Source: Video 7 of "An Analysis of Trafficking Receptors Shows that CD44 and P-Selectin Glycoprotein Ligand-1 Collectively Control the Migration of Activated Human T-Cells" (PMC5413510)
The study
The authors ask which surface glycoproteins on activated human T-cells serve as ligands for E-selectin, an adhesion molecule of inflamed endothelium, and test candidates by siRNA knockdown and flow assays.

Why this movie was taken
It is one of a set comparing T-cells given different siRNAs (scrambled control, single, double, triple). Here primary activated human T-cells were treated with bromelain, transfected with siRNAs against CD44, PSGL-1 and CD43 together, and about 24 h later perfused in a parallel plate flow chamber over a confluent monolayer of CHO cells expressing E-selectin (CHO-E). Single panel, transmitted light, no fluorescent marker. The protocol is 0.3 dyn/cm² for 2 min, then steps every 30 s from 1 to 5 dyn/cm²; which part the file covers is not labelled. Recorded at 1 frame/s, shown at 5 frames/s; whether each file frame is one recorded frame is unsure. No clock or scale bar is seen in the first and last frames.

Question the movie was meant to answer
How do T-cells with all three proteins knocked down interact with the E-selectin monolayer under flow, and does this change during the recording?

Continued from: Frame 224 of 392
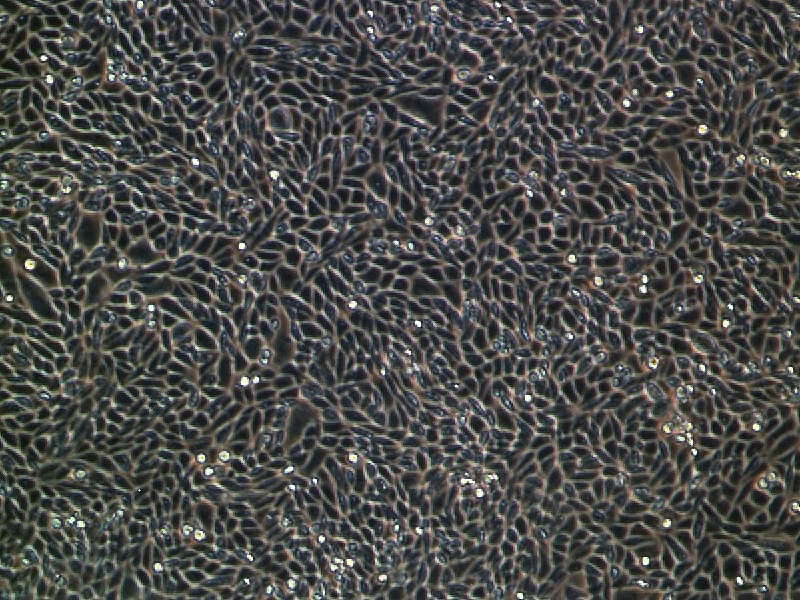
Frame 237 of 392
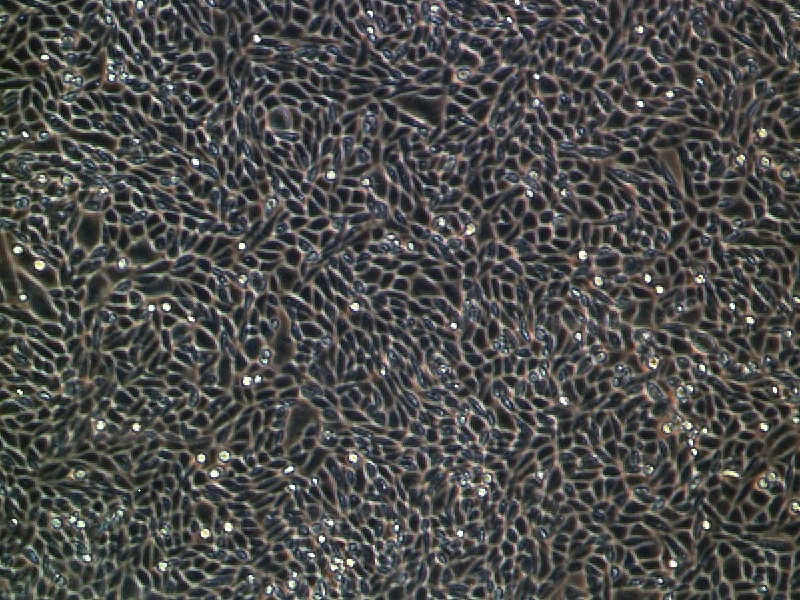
The bound T-cells keep rolling on E-selectin under the raised drag, and neighbouring cells differ enough in hold that pairs are pulled apart. In one pair lying across the flow, a cell slips forward about one diameter by frame 226 and then creeps, while its partner barely moves. Another pair hardly advances until 235, then separates by 237, its cells jumping about three and one to two diameters.

On open sheet one roller moves steadily for about four diameters. Three others cover roughly four to seven, then nearly stop at 235-237, so new bonds can still brake them. A cluster in the middle of the layer sheds cells, one of which rolls just downstream.

By 237 two T-cells have appeared upstream and a blurred cell or clump moves fast downstream. The anchored round cells keep the same lean throughout, so drag is probably constant here, and the different histories reflect how many bonds each cell holds. Many cells stay fixed, without wash-off.

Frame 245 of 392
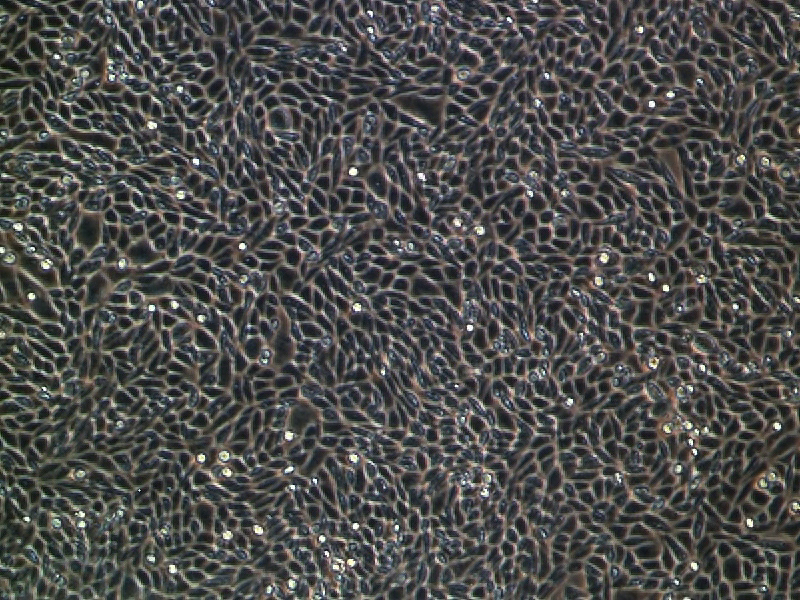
The bound T-cells respond together again at about frames 240-242, a third shared quickening and the clearest so far. More than half of them now move noticeably within three frames, against about two in five just before, and the anchored round cells tilt further downstream at the same moment. Coming thirty frames after the last, it fits another 30 s shear step.

The higher drag exposes the weakest attachments. An adjoining pair barely moves until 242, then both cells are gone by 244, probably because touching cells share drag or lose bonds in quick succession. Several rollers advance two to three diameters across 241-245, and one slides past a stationary neighbour.

Some releases come earlier and are therefore local: two nearby bright cells leave the site of a rounded cell between 237 and 238, and two reappear about twelve diameters downstream, probably the same ones. By 240 one is gone, while the other brakes beside a large flat CHO-E cell and creeps on. A few T-cells appear upstream and creep, so some capture or rolling-in continues. Losses now outpace gains, but many cells remain held.

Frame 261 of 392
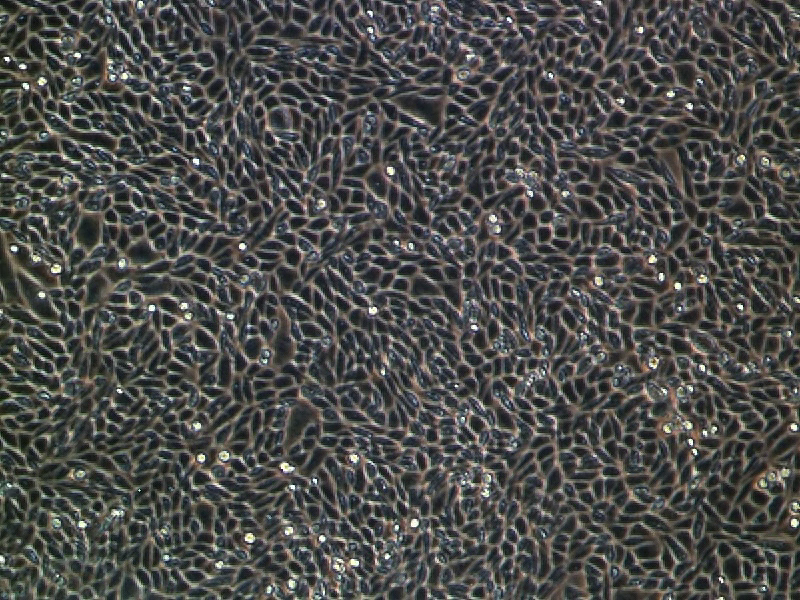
The T-cells still roll on renewable E-selectin bonds, and rollers now catch up with slower cells. The anchored round cells keep the greater lean they took up at about 242, so drag has stayed high, and surviving rollers are adapting to it rather than being swept away. Near the middle of the layer, a trailing cell advances about four diameters, mostly before frame 253, while the one ahead gains only two. They then creep on almost together, perhaps because contact or sheltering changes their drag. Another cell leaves two fixed neighbours after 248, moves several diameters and slows against a held cell by 256.

Elsewhere a roller on open sheet covers about four diameters almost evenly, so its bond formation and loss are nearly balanced. A T-cell first seen there at 253 brakes progressively over its next three to four diameters, probably as it gains bonds.

Weakly held cells still go: the one beside the large flat CHO-E cell has left by 248. Several new cells stand near the upstream side by 261, though they may have rolled in already tethered. Streaks of free cells have almost disappeared, so fresh capture is probably rare. Many cells stay fixed, and there is no wash-off.

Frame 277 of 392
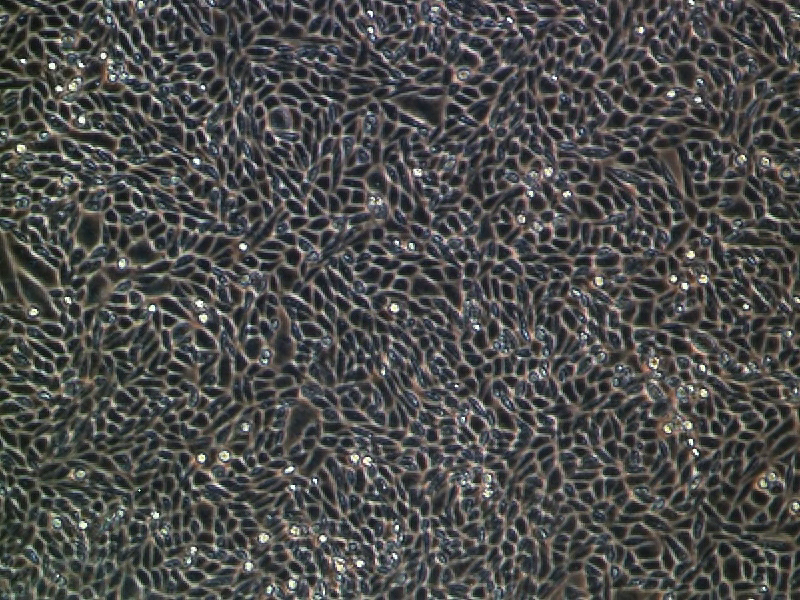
The surviving T-cells quicken together near frame 271-272, another shared response thirty frames after the last, so a further shear step is the likely cause. The share moving noticeably in three frames rises to nearly six in ten, and the anchored round cells tilt further downstream at the same time. One roller on open sheet creeps about two diameters to frame 272, then covers three to four by 277. Another inches past a large flat CHO-E cell before jumping nearly two diameters after 274, and a neighbour that had been edging forward speeds up and is gone by 277. The starts spread over several frames, and other rollers hold even speeds: one cell gains under two diameters and an adjoining pair about two. Cells probably differ in how many bonds they hold, so the same rise in drag moves them to different degrees.

One cell that was stationary until 264 slips and has left by 269, before the step, so chance loss continues as well. T-cells remain near the upstream side, probably partly rolled in already tethered, but they do not replace all those lost. Many bound cells stay fixed, so the remaining ligands still prevent general wash-off.

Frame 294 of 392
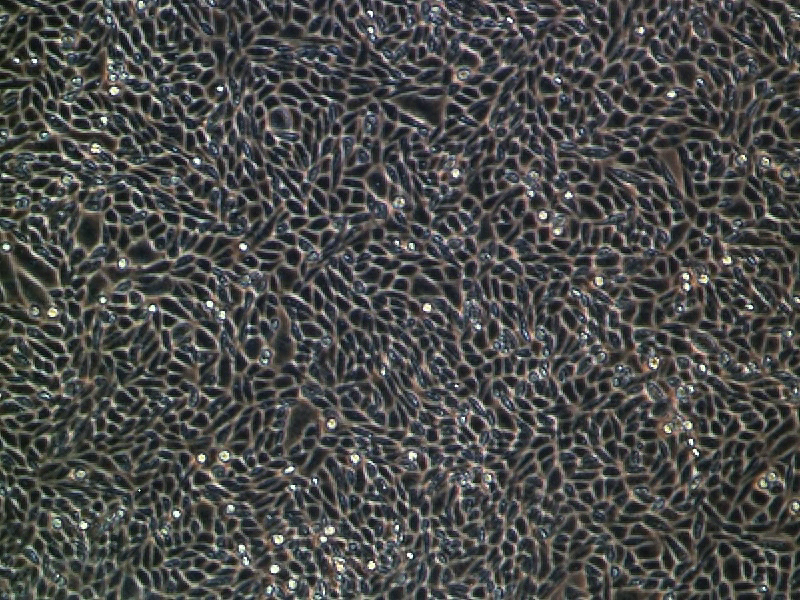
The T-cells brake again after the quickening at about 272, although the anchored round cells keep their greater lean, so drag has not fallen. New E-selectin bonds have probably caught the cells that stayed, while the weakest had already gone. One cell rolls very evenly, so its bond formation and loss stay nearly balanced. It advances eight to nine diameters, onto and off a large flat CHO-E cell, without stalling at either edge. E-selectin is therefore probably not very different on that cell and its smaller neighbours.

A touching pair just downstream separates: the front cell rolls four to five diameters, quickest at first, while its partner does not move. Two other rollers creep, then quicken at different times, one from about frame 288 and the other after 291. The steady roller does not quicken with them, so these late starts look like local bond loss under a constant load.

Some bright cells have left an upstream cluster, yet many cells stay fixed. The number of bound T-cells falls only slightly over the interval, so those that survived the step are holding.

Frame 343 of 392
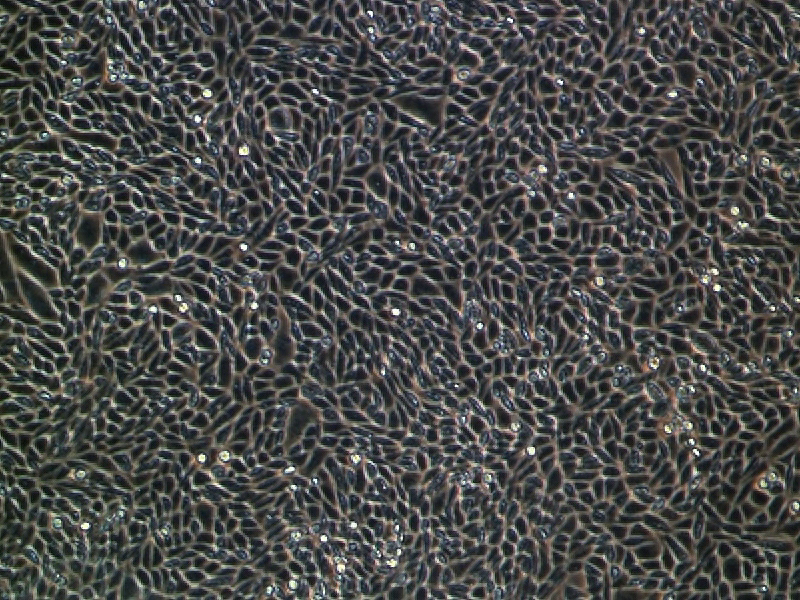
Many of the remaining triple-knockdown T-cells now roll over long distances on E-selectin, so their renewed bonds slow them without stopping them for long. At about frame 302 the anchored round cells tilt further and the T-cells quicken modestly together, one more shear step on the 30-frame rhythm. Near 332 several of the anchored cells lean slightly more, but the T-cells do not speed up; most of those left then move little. They are probably the best-anchored remnant.

Three rollers near the upstream side advance about eight to fifteen diameters. Of two neighbours, one runs some eighteen diameters, fastest at 310-327 before slowing, while the other gains only four to five. Another roller brakes progressively, and one accelerates from about 310 and is out of sight by 335, probably released. This scatter between the steps reflects each cell's own gain and loss of bonds.

By 343 the upstream edge has few bright cells left and free cells no longer streak past, so replacement of lost cells is fading as the population shifts downstream. Several fixed cells remain, so there is thinning rather than sudden wash-off.

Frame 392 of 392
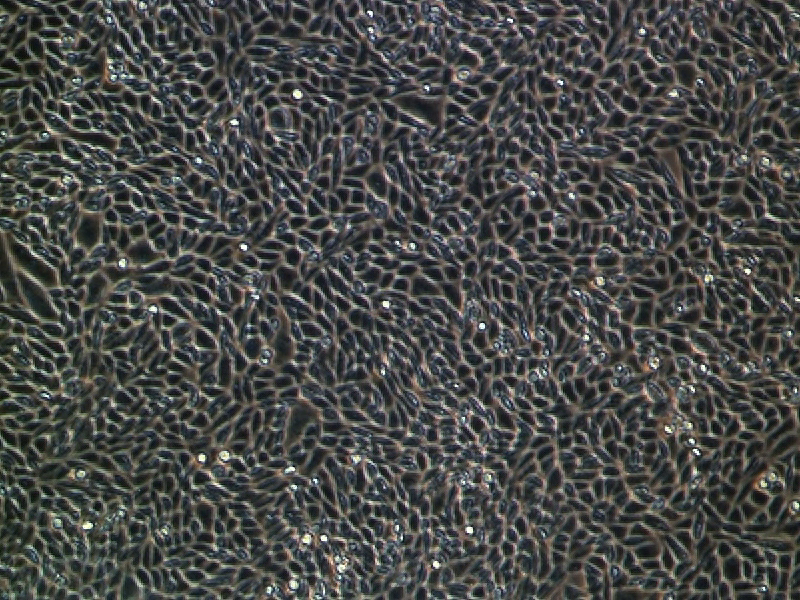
The triple-knockdown T-cells that remain still roll on E-selectin, while the rest let go faster than new cells replace them. At 361-362 the anchored round cells make their largest sudden lean since T-cells arrived, and the share of T-cells moving roughly doubles, so drag has risen once more. The remaining rollers quicken only briefly. Two neighbouring rollers creep until about frame 367, jump by 376, then brake. A smaller one nearby runs fastest at 351-367 and slows across that same window, while a cell near mid-layer quickens through frame 384. Starts this scattered again reflect each cell's own bonds under the common load.

One bright cell is gone by 351, a long roller after 376, and the downstream cluster has shed most of its bright cells, two of which probably now roll just ahead of it. Few new cells enter, and the bound population has about halved over the interval. Several fixed cells never move, but they may include rounded CHO-E cells. In the last two frames the leaning cells start to swing back upstream, probably because flow is being stopped.

The cells still rolling go no faster than those soon after the first step at 182. Either they form bonds faster as drag rises, or only the best-equipped cells are left.

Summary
The CHO-E sheet displays E-selectin, which binds sialyl Lewis X-type sugars on T-cells through rapidly renewed bonds. New bonds in front and lost bonds behind allow rolling under flow.

Round refractile cells already on the sheet are probably rounded CHO-E cells, and many remain in frame 392, so some "fixed" cells may not be T-cells. Several lean with the flow and so report drag: they tilt in the first frames, swing back from about 61, tilt further at about 212, 242, 272, 302 and 361, only slightly at 182 and 332, and relax in the last two frames. The 120-frame low-flow phase and 30-frame steps match the stated protocol if one frame is one second.

Unbound T-cells streak past from 62-64, and some are captured by 79-99. To 180 they accumulate, creep, slip and re-stick at staggered times, which suggests few bonds per cell. At about 182, 212, 242 and 272, and more weakly at 302 and 361, many bound cells quicken together, then most brake. Streaks fade after 182 and are almost gone by 250.

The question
The movie answers this largely. T-cells treated with all three siRNAs still tether to and roll on E-selectin, with stalls, jumps and releases.

The interaction changes with shear. Tracked bound T-cells rise to about 80 by 180-210, then fall to about 64 at 244, 45 at 300, 37 at 340 and under 20 at the end. Rollers move roughly half again to twice as fast after the first step as before it, with little further increase. Loss is stepwise thinning, not sudden wash-off. It reflects both rising shear and a dwindling cell supply.

In the single scrambled-control movie, about twice as many moving T-cells are tracked at 180 (122 against 60) and three times as many at 360 (54 against 18), which fits weaker binding after knockdown. The double-knockdown movie resembles this one. One field each, without matched cell input, cannot size the effect. Nor can the movie separate residual CD44, PSGL-1 or CD43 from other ligands; in human HL-60 cells, N-glycans and glycolipids also support E-selectin rolling (PMC4960646). The stress at each step is unlabelled.

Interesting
1. T-cells gather at pre-existing round-cell clusters by 188, and these have shed many by 245-392. Round cells may trap T-cells by contact or sheltered flow, inflating apparent binding. I am fairly sure of the gathering, unsure of the cause. Labelled T-cells and an E-selectin-blocking antibody or EDTA would separate lodging from selectin bonds.

2. Neighbouring T-cells roll very differently: one crosses a large flat CHO-E cell evenly (277-294) while others stall and jump. Uneven knockdown or ligand density is plausible, but unproven. Breaking of single membrane tethers makes rolling neutrophils jump forward (PMC4928115), which could explain some jumps, although those are much smaller and no tether is visible here. Staining each roller for the three proteins and for E-selectin-binding sugars, alongside an E-selectin map, would test the first idea.

3. Each shear step makes T-cells lurch and then brake while the anchored cells stay tilted, so the rollers slow under undiminished drag. Faster bond formation, more bonds per cell or selective loss of weak cells could each do this. I am confident of the steps and the braking, unsure of the mechanism. Following the same cells through every step, with a synchronized pump record, would separate adaptation from selection.

